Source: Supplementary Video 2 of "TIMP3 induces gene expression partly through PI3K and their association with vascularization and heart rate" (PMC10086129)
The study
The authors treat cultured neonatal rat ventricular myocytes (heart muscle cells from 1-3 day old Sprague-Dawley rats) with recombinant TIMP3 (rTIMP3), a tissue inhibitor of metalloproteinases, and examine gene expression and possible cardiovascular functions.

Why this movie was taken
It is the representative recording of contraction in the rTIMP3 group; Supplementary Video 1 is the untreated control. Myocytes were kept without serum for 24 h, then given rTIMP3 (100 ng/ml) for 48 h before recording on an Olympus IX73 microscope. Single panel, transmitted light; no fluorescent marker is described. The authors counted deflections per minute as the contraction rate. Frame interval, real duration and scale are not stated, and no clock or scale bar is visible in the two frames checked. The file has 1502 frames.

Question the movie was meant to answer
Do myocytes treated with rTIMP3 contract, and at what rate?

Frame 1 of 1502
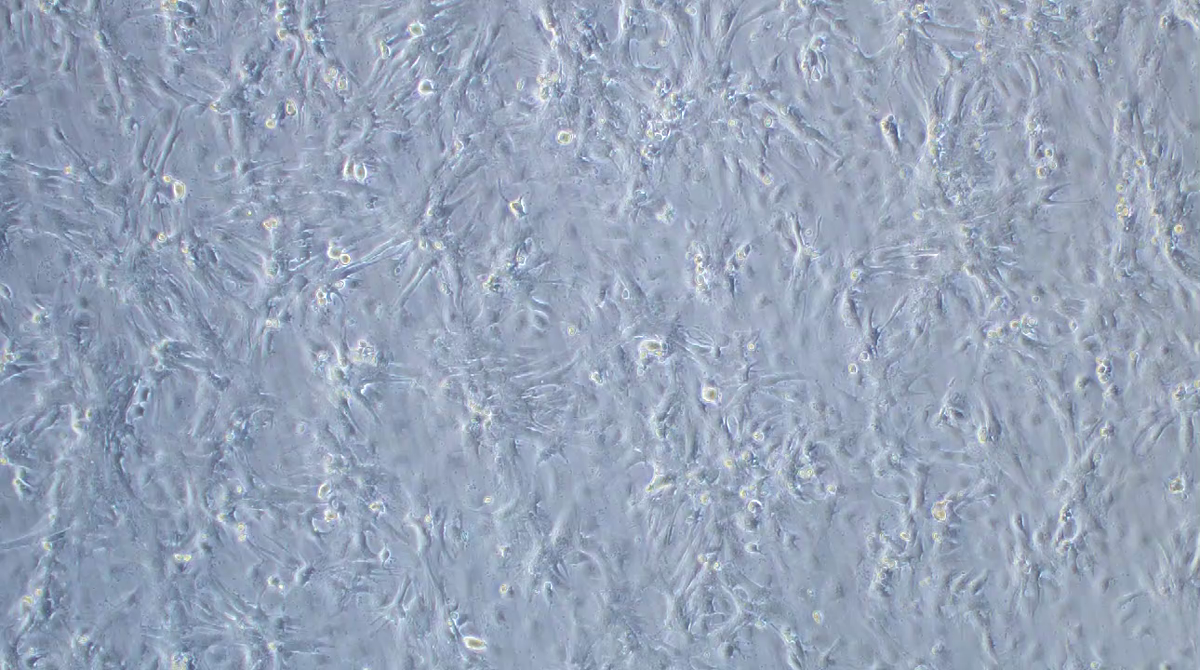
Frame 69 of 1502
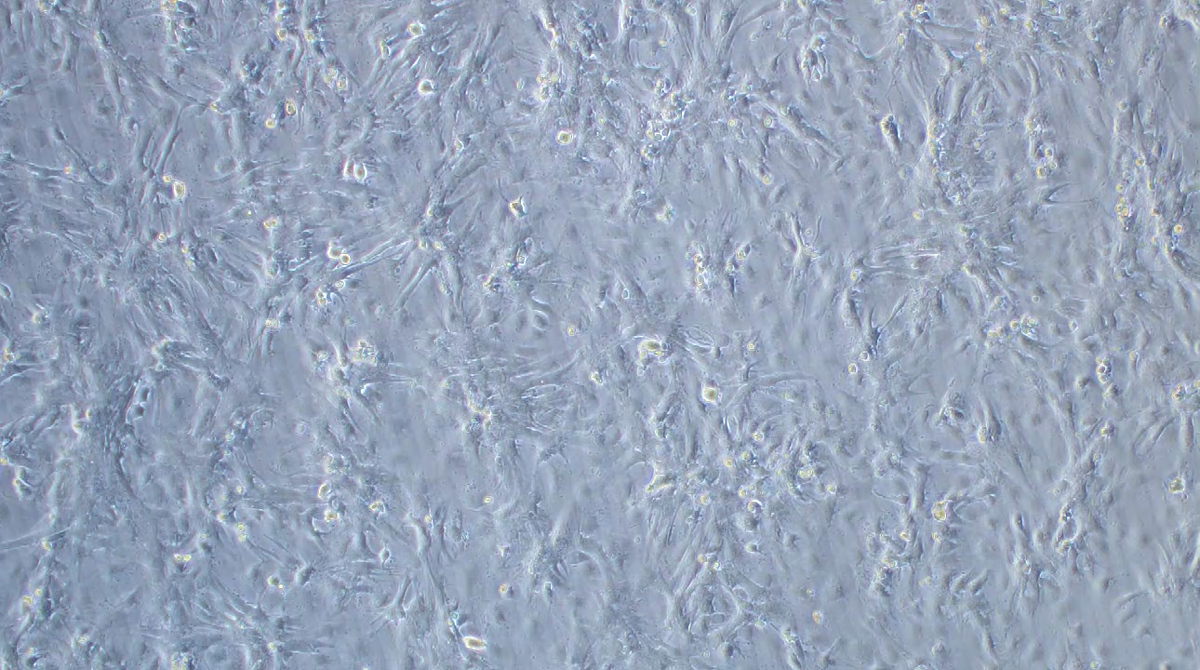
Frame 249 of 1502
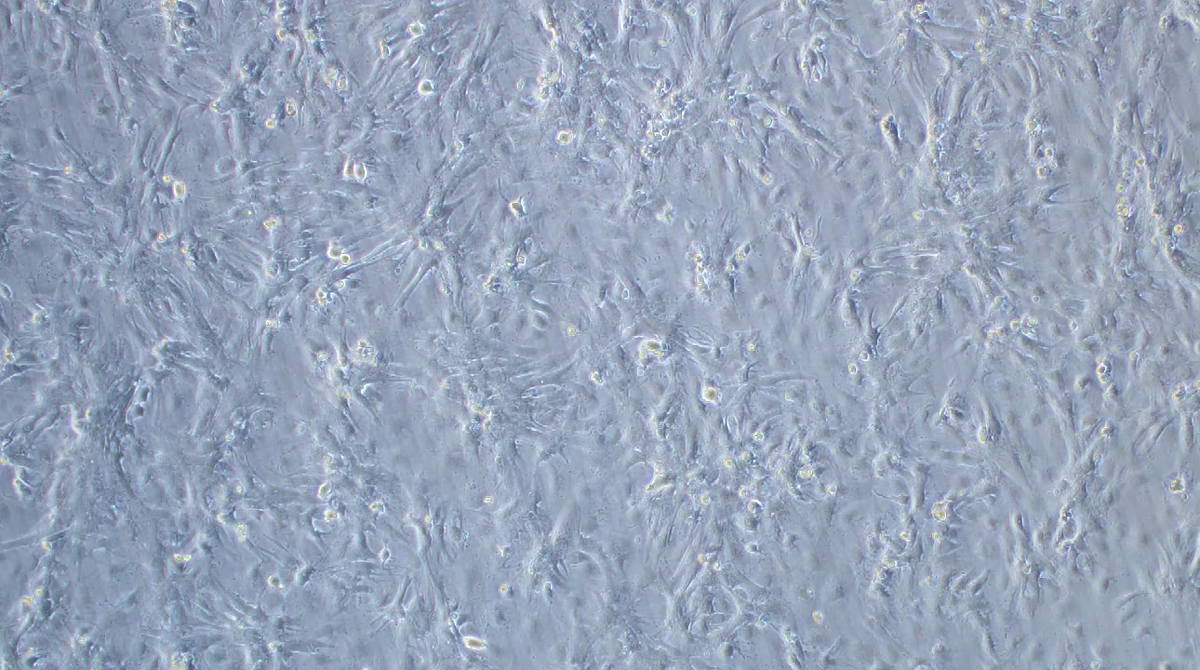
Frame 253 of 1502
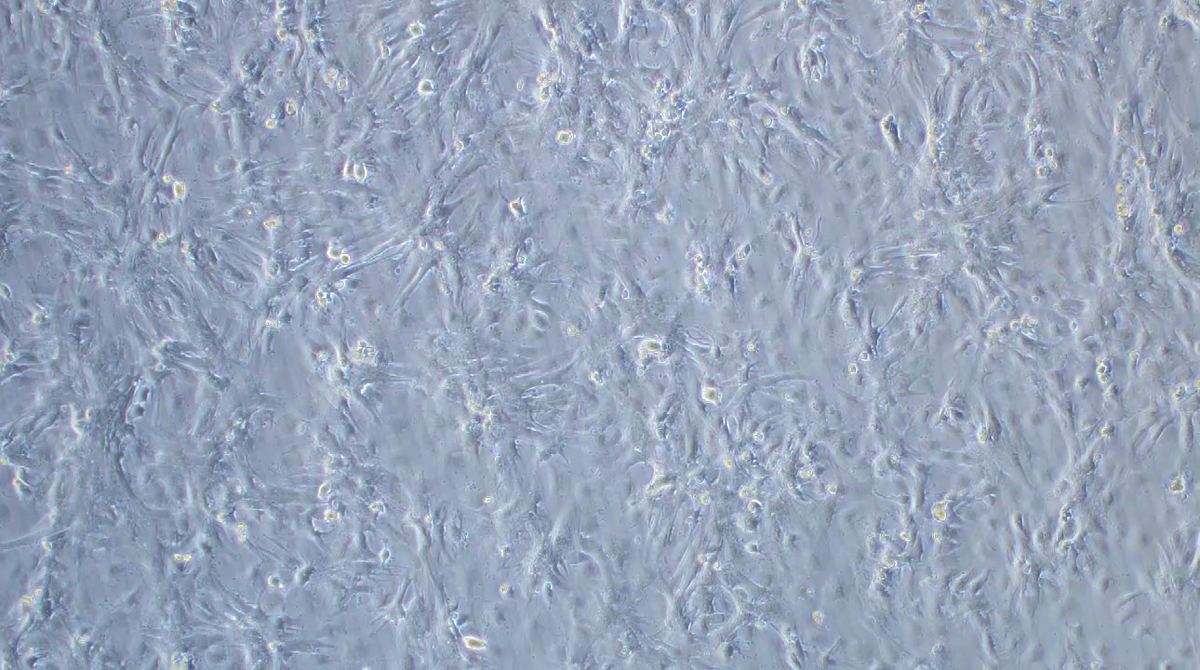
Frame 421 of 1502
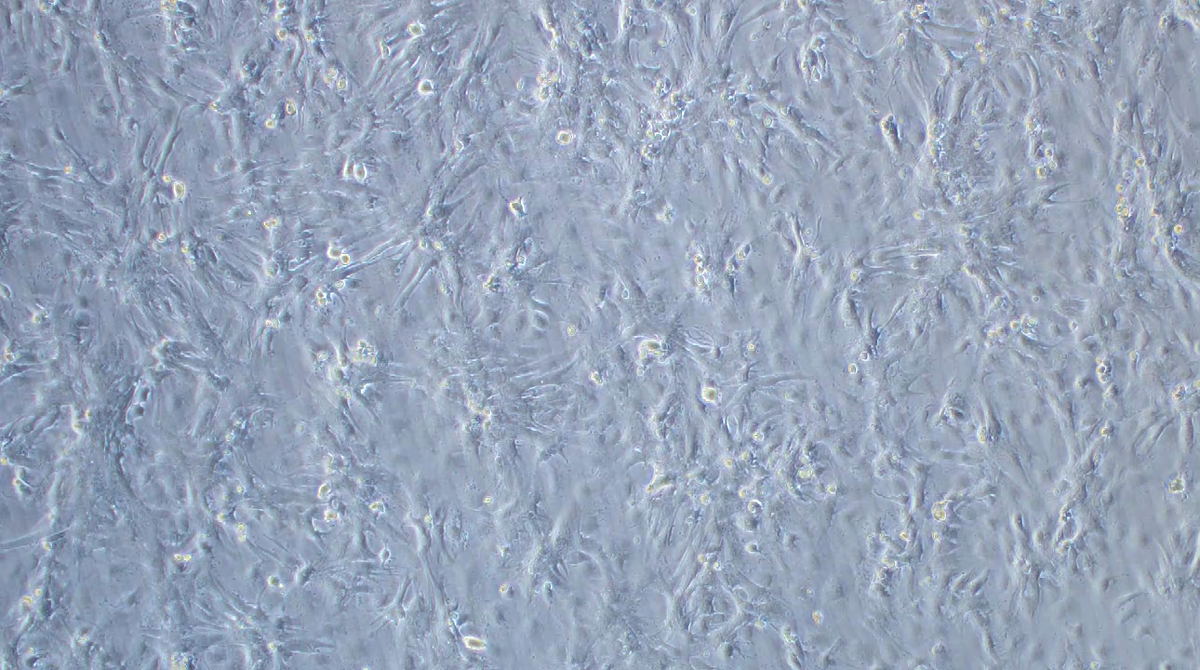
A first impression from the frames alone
A nearly confluent rTIMP3-treated sheet beats as a mosaic of separate rhythms instead of one syncytium. The notes record about 350 small local contractions with stable, unequal periods (knot about 48 frames, strand about 62, others 98 to 240 or single beats). Usually under one part in a hundred of the field moves at once. The authors' control recording has about 17 shared beats moving most of its field. Contacting neonatal myocytes generally synchronise, so treated cells may be poorly coupled electrically. A deflection-per-minute count would miss this and would depend on which cell was chosen. TIMP3 could act through matrix contacts, shedding of adhesion proteins or gene expression, but one field per condition cannot show causation. Myocyte density and fibroblast content are equally possible causes.

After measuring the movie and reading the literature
Treated heart cells beat separately, not together
In the one film of heart muscle cells treated with the protein TIMP3, about 70 small spots twitch mostly on separate schedules while over nine-tenths of the sheet stays still, whereas in the one untreated film more than half the sheet twitches together, but one film of each cannot tell whether the protein or simply a difference between the cultures is the cause.

What is missing comes first: there is one treated and one control field, and no stain, dye, pacing or replicate that could test cause.

Heart muscle cells grown as a touching sheet normally share one pacemaker. The untreated movie does this: about 17 beats, each moving roughly half of the field, with tiles on opposite sides correlated at about 0.8. The rTIMP3 movie does not. After removing compression jumps, I find 69 small contracting sites with 435 contractions, or 21-84 sites depending on threshold. Only 8% of tiles contract at all, and typically under 0.5% at any moment. Intervals range from 48 and 63-66 frames at the two named sites to 240 frames and more; 18 of 69 sites are fairly regular. Correlation is gone beyond 60 px, and before frame 1400 coincidences fit random time shifts. Weak signal does not explain this. The observation is confirmed.

Independence is not complete. Near frame 1440, 13 of 17 sites in the right third contract together, so some electrical or mechanical linkage remains, and over the whole movie sites coincide slightly more than chance. Contractions also last about 1.5 times longer in the treated field.

Poor electrical coupling, the first reader's reading, is partly supported and untested. What is seen is scattered, largely independent islands in a still sheet. Separated myocytes normally beat this way, and fibroblasts link them imperfectly. Scarcity alone is not enough: where local density of moving tiles matches, control tiles still follow the shared beat (r 0.86) and treated tiles mostly do not (0.26), although control patches border dense beating tissue. An ordinary difference between cultures remains the leading root cause. A treatment effect is the main rival, since contractile and calcium-handling genes fall and inflammatory genes rise, and cytokines disturb Cx43. Adhesion gene sets are not significant by GSEA. Silent myocytes cannot be told from fibroblasts.

The paper reports only a lower beat rate. At an assumed 30 fps its rates resemble my median treated interval and the control's shared beat, so its two bars may compare local pacemakers with one common rhythm. That is inference.

Drug-induced desynchrony in these cells is known (PMC3338611); only the link to rTIMP3 would be new. Blind recording of several fields and dishes, troponin and vimentin staining, Cx43 and dye transfer, pacing the treated sheet, and heat-inactivated rTIMP3 with an endotoxin control would decide.

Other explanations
1. rTIMP3 lowers contractile capacity or differentiation (about 35%). For: ACTC1, TNNI3, MYH6, RYR2, ATP2A2 and KCNJ12 down (Fig 3B); cardiac muscle contraction gene set NES -2.43; contractions about 1.5 times longer. Against: bulk RNA would also change if the myocyte share fell; SCN5A is up; MYH7, ANP and BNP unchanged; one field per group.

2. Inflammatory uncoupling, including a contaminant of the recombinant protein (part of rival 1). For: IL1B, IL6, CCL2 and TLR2 up, TNF, NF-kB and Toll-like gene sets up; IL-1b+TNF+IFN-g misplace Cx43 and cut dye transfer. Against: no connexin or dye data; contamination is my inference, with no evidence in the paper.

3. Primary junction or adhesion loss, the first reader's idea (about 20%). For: decorrelation within 60 px in a near-confluent sheet; lower synchrony than control at matched local density; cell adhesion, focal adhesion and ECM-receptor pathways enriched (Fig 1B). Against: those three gene sets are not significant by GSEA (FDR 0.156, 0.285, 0.317); JUP and GJA5 rise; blocking adhesion-protein shedding should keep contacts (inference); silent coupled myocytes cannot be told from fibroblasts.

4. Codec, drift or focus artefact (below 2%). Against: site-specific periods unrelated to the 250-frame keyframes; drift at most 0.15 px in treated; control passes through the same code with a common rhythm.

5. Low amplitude hides synchrony (below 3%). Against: equally weak control tiles correlate at 0.64 far apart, treated at -0.01.

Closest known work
Nearest, opened: PMC3338611: single NRVMs show uncoupled, confluent NRVMs coordinated calcium oscillations, and 2 uM 2-APB turns coordinated into desynchronised spiking. Same cells and a drug-induced mosaic; differs in agent and in calcium rather than contraction.
PMC3123623 (opened): non-contacting rat myocytes beat independently, fibroblast bridges synchronise them unstably; few-cell arrays.
PMC517946 (opened): independently beating rat myocytes synchronise within 90 min of contact.
PMC8178324 (opened): intervals of isolated cells widely dispersed (1.11 +/- 1.17 s) vs clusters (1.25 +/- 0.17 s).
PMC11317259 (opened): cytokines misplace Cx43 and reduce dye transfer; no beating mosaic.
PMC10086129 (source, opened): same movies, slower rate only.
PMC8402944 (abstract only): ADAM10 inhibition limits N-cadherin cleavage.
Left as new: only the link to rTIMP3, in one field. Three searches on TIMP3 and cardiomyocyte coupling, conduction or beating returned no paper besides the source linking them.

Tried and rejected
- Whole-frame difference: dominated by keyframe jumps in the treated movie.
- Low threshold (1.5): contaminated by keyframes, so area figures use threshold 3.
- 'About 350 events, about 50 places': within my range (41-47 sites, 336-369 events at threshold 2.5).
- 'Stable' periods: only 18 of 69 sites qualify.
- My earlier wording 'most of the right third contracts together': corrected to 13 of 17 sites, about 11% of its area.
- Sparseness as the whole explanation: weakened by the density-matched test.
- Stage bump as cause of the 1440 event: rejected.
- Direction of spread in that event: peak times 1435-1444 are too close to the sampling step to call a wave.
- Texture as a myocyte count: not trusted. Supplementary Fig 4 as a density check: different, sparse cultures.

